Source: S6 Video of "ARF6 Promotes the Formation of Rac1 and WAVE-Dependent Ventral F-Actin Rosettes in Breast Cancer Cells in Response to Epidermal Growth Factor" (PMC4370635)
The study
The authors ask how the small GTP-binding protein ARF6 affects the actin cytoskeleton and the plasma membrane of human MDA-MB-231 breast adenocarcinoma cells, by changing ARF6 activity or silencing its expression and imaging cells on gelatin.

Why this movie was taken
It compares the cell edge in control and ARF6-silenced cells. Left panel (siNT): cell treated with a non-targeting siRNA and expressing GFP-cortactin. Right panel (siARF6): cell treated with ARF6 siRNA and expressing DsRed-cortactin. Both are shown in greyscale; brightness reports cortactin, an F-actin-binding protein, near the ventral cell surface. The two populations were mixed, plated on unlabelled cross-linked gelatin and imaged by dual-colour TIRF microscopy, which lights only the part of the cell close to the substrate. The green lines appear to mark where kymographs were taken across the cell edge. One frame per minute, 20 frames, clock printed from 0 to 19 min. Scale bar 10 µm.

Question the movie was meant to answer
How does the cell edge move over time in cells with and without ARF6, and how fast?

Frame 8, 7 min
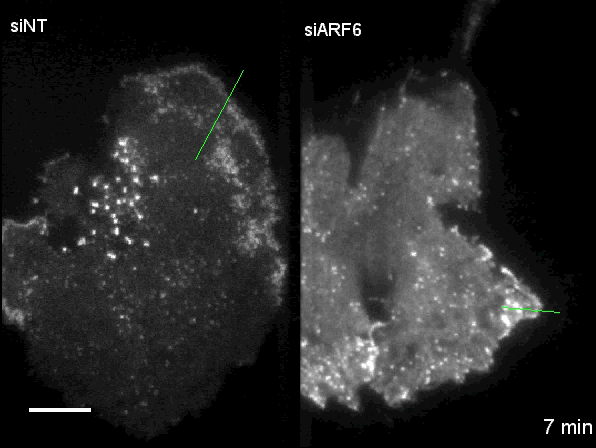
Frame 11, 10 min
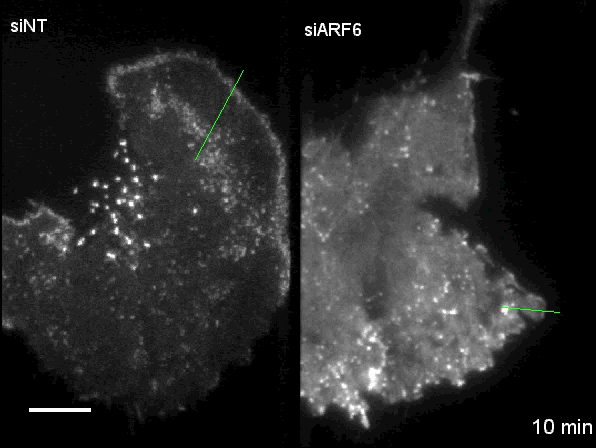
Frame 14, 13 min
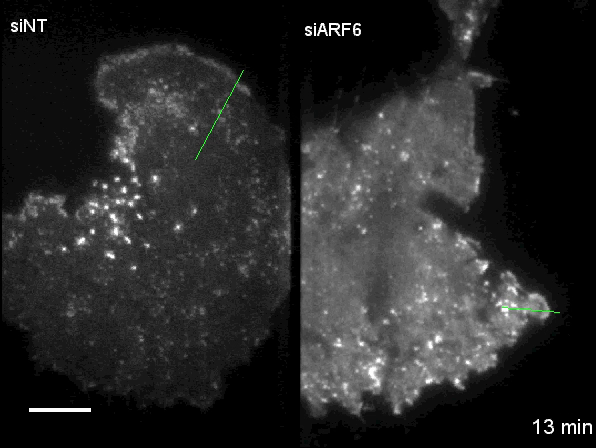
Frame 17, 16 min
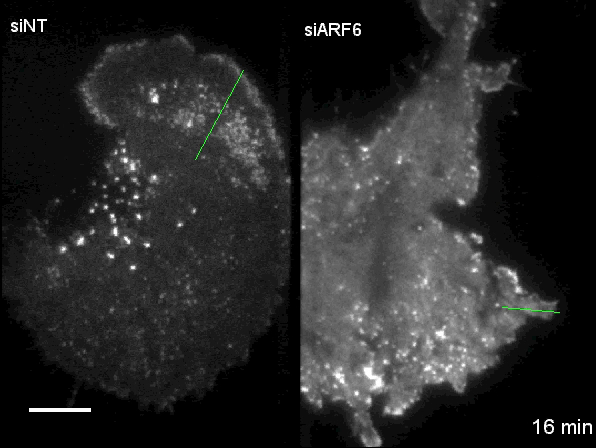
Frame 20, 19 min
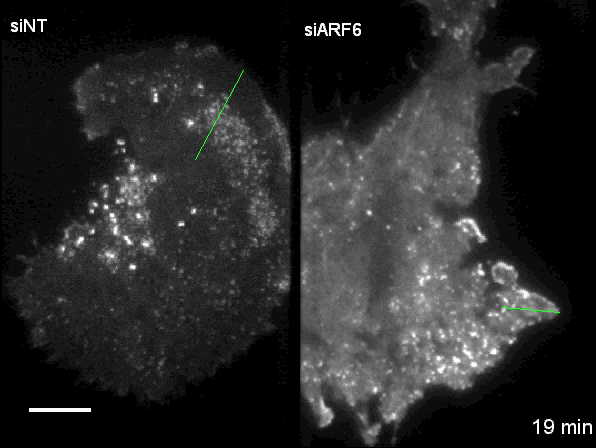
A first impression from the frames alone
The inner cortactin band shifts between the two ends of the front, like a back-and-forth actin wave. Seen: the band is strong along the flank at about frames 8-11, fades there while it strengthens behind the upper lobe (frame 12), and appears along the concave neck beside the puncta (frames 14-16). It then re-forms on the flank (frames 16-17) and lengthens along it (frames 17-20). Earlier notes treated the flank band and the neck haze separately; together they could be one zone whose activity moves around the front in both directions. Inference: an excitable ventral actin wave with a refractory phase could do this, as could independent local activations.

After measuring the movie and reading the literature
Cortactin band moves around the cell front
In one control breast cancer cell, a band of the actin-binding protein cortactin lights up on one flank, then behind the upper lobe, then at the opposite neck, and about ten minutes later on the flank again; the band matches what the paper calls ventral rosettes, and a single wave travelling back and forth is not shown.

What is missing comes first. All of this is one control cell followed for 20 minutes, with one trip along the front and one return. The files cannot separate a travelling wave from neighbouring activations: that needs frames every few seconds, a Rac, PIP3 or Arp2/3 reporter, and more cells. My attempt to repeat the order in S5 failed because fixed puncta dominated.

Behind the leading rim lies a granular cortactin band. On the flank it doubles at frames 7-8, is gone by 14-15 and doubles again at 17-18. Along a line from flank to neck with bright puncta removed, the flank peaks mostly at frames 8-9, the upper lobe at 10-12 and the neck at 14-15 (r 0.85, about 8 um/min, p 0.006). The line was drawn after seeing the movie, so that p is optimistic. The upper lobe was also bright at frames 4-7, before the flank.

The return does not look like travel. Most flank positions peak together at frames 18-19 and the centre of activity jumps across the front between frames 17 and 18, which partly meets the first reader's own refutation. Spread down the flank is clear in raw signal in both events, but with puncta removed it holds, weakly, in one of two. Neck and top follow the flank poorly in lag correlations.

In the first flank event the rim advances while the band moves inward at about 0.5-1.0 um/min in three of three sectors, as an expanding ring meeting the edge would. In the second, only one of three sectors shows it, briefly. Rearward flow could add to this inward motion but could not spread signal 20-30 um along the front. A display step at frames 6-8 weakens the timing of the first event, not the second; the panel border crops the far flank.

The source paper already has the structure: Fig 2A labels such bands ventral rosettes, and the text says rosettes expand as waves and merge with the edge. Fig 2E shows this cell but measures only edge speed. Similar bands are visible by eye in the S5 control and not in the one siARF6 cell here. Ventral waves that drive protrusion are well known, and an active zone that alternates along the front is known for microglial ruffles.

The sequence is real in this cell and is most likely ordinary rosette activity whose active zone shifts. What remains new is small: its order along the front and a ten-minute re-firing, once. The cause is untested.

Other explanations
1. Separate local activations, each spreading a few um, in this order by chance or by a shared trigger. For: step-like return, patches on together at frames 10-12, weak neck and top correlations. Against: ordered flank-to-neck times (p 0.006, post hoc path). About 0.6; compatible with each patch being a rosette.
2. Rearward flow of edge-born speckles as main cause of the band. For: inward motion at 0.5-1.0 um/min in event 1. Against: cannot carry signal 20-30 um along the front in 5-6 min; no inward motion at 35-60 deg in event 2. Speckle matching does not decide: flank shifts were 0-2 px in 4 of 6 pairs (NCC 0.56-0.78), but body texture without a band also matched near zero shift in most pairs (0.24-0.65), and event 2 pairs matched poorly (0.24-0.60). About 0.2.
3. Cropping, edge shape, display step or TIRF height. The display step falls on event 1, the far flank is cropped, and the lobe rim makes a false diagonal. But the band is granular and event 2 has no such step. About 0.05.
4. Puncta cluster mistaken for the neck part. Path signal at 42 um still rises from 0.10-0.15 at frames 11-12 to 0.50 at 14 after puncta removal. About 0.15 for the neck part only.

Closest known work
Nearest: PMC4370635 (source, passages and Figs 1-2 opened): same structure, cell type and movie, outward waves merging with the edge. Left as new: the order along the front and the about 10 min re-firing at one flank, in one cell.
PMC12380181 (review, passages opened): ventral excitable waves, including in cancer cells, cause protrusions on reaching the edge, with refractory zones; general framework.
PMC3206032 (passages opened): ventral F-actin waves in U2OS by TIRF, 1.61+/-1.06 um/min; wave motion independent of the edge; no along-front reversal in the passages.
PMC6705860 (passages opened): microglia ruffles whose active zone alternates along the front (ruffle period about 6 s), and rearward dorsal waves about 2.5 um/min; the side-to-side idea is shared, but structure and time scale differ.
PMC6413885, PMC5902610, PMC7380942 (search abstracts only, not opened): cortical waves organising protrusions; recurrent circular dorsal ruffle waves; Rho GTPase waves at cell edges.

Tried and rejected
Clean diagonal at 115-140 deg in the polar map: the lobe's moving rim. S6 as an excerpt of S5: best template match only 0.52-0.66, so no match. S5 arc kymograph: dominated by fixed puncta. Band-area detector, siNT 116-276 um2 against siARF6 20-50: rejected as a band measure, because it already reads 116-132 in siNT at frames 1-2 before the band exists, so it counts puncta, and the fluorophores differ. Activity centroid: noisy and jumps. Speckle matching: not decisive. Checks returned no output; a reduced version is a check, without the S5 siNT/siARF6 comparison. A per-sector time-shift null was not run.

